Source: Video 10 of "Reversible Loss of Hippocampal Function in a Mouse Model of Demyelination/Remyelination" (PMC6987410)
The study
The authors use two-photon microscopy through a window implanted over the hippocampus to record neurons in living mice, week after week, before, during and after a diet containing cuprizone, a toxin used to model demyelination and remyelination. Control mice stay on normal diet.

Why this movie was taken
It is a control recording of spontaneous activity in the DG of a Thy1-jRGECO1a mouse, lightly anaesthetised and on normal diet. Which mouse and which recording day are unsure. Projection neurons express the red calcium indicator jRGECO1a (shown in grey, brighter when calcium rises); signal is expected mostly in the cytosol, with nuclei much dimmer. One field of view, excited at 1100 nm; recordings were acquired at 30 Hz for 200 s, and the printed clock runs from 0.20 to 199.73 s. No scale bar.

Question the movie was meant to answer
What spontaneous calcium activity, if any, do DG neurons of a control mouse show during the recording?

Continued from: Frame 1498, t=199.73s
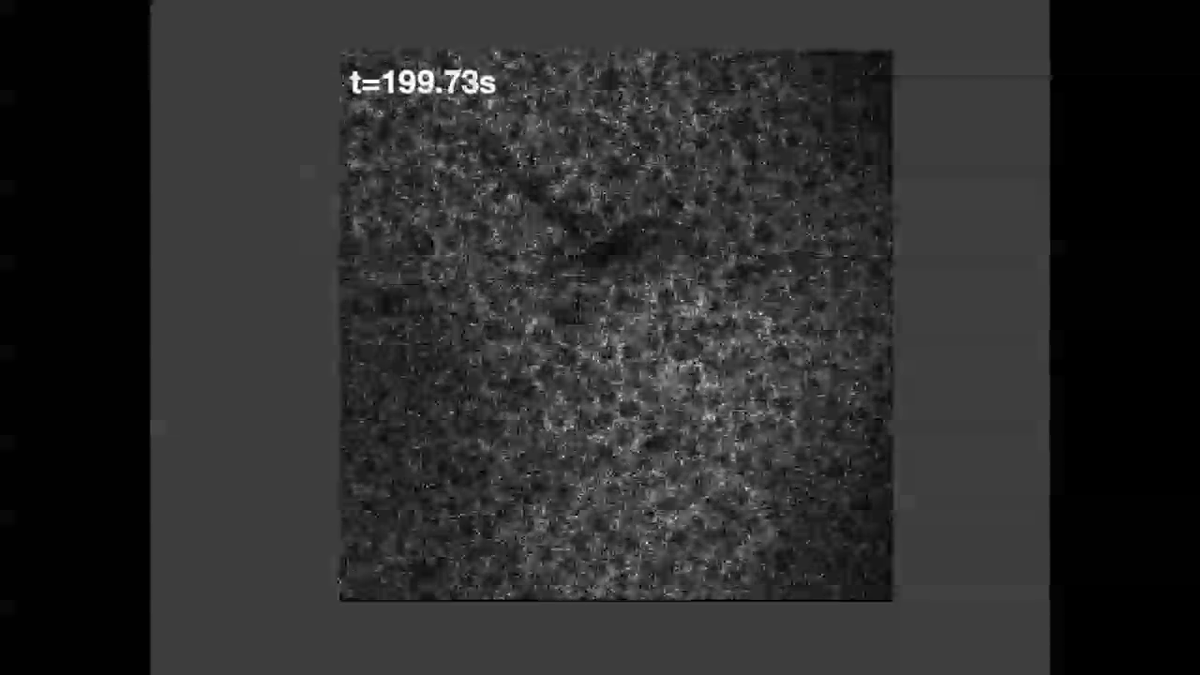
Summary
The movie shows a crowded layer of dentate gyrus neurons, probably granule cells, with jRGECO1a in a thin rim of cytosol around each dark nucleus. From other work, these cells rest near −70 mV, fire rarely and tend to fire in bursts when they do (PMC3909463). When one spikes, calcium enters through voltage-gated channels and the indicator brightens, then dims as calcium is buffered and pumped out.

The layer starts near rest (0.2 s). Single cells or small sites then brighten in turn: a pair at 9.7 s, several at 11.3–12.1 s, a ringed soma at 16.5 s, a patch in the dim corner at 24.1 s that fades by 25.3 s, a bright soma at 26.5 s, and a soma below the vessel at 36.9 s and twice between 46 and 48 s. A clear somatic event rises within 0.4 s at 53.3 s, peaks again at 54.5 s and is gone by 55.7 s. A forked site fires at 61.7 s. Strong events are then rarer (91.3, 93.3, 127.4 and 138.6 s), apart from three somata in sequence at 142.6, 144.6 and 145.8 s, and the layer ends near rest at 199.7 s. No wave or lasting calcium load appears.

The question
These neurons show sparse, brief calcium rises, usually in one to three cells at a time, against a silent majority. Most rises last about one second, some two to three. About 60 strong rises occur at about 50 sites, in a field with roughly 370 countable nuclei. Since some sites may be dendrites or cell caps, this does not give an exact active fraction. Strong rises fall from about 35 per minute in the first 65 s to about 9 per minute afterwards, although sampling is even and the noise constant.

Weak events remain uncertain because of noise and compression; sideways shifts are corrected, and no large change of depth is evident. One lightly anaesthetised recording can't define normal activity. The same count, including weaker rises, gave about 130 here, 241 in a dentate recording of another mouse before cuprizone, and 4 in a companion recording that is probably also a dentate control. Its mouse and day are unsure.

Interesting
A few cells contribute repeatedly. The soma below the vessel (36.9, 46.5, 48.1 and weakly 196.7 s), a second ringed soma (16.5 and 51.3 s), a third (7.7 and 53.3 s), and a ring beyond the vessel (127.4 and 138.6 s) each brightened again in place. They could be more excitable granule cells, perhaps young ones, since adult-born granule cells include high-rate neurons (PMC9630129). I am fairly sure of the repeats and unsure of the cause; birth-dating labels would test it.

Cells sometimes fire together or in close succession (9.7 s; 142–146 s). Simultaneous strong rises are no more common than chance when event times are jittered. Near neighbours fire within two seconds of each other somewhat more often than shuffled positions predict, but the excess is small and some pairs may be parts of one cell. Longer recordings, then silencing entorhinal input, would test whether shared input matters.

Some small sites brighten without a visible soma. A narrow site stayed high for about three seconds from 42.9 s and rose again at 50.1 s, and a short process beside the vessel rose four times (14.1, 100.1, 136.1 and 190.7 s). They could be dendrites with local calcium entry, or obliquely cut rims. I am sure their brightness changed, but not of their identity; fast volume imaging with sparse labelling would resolve it.

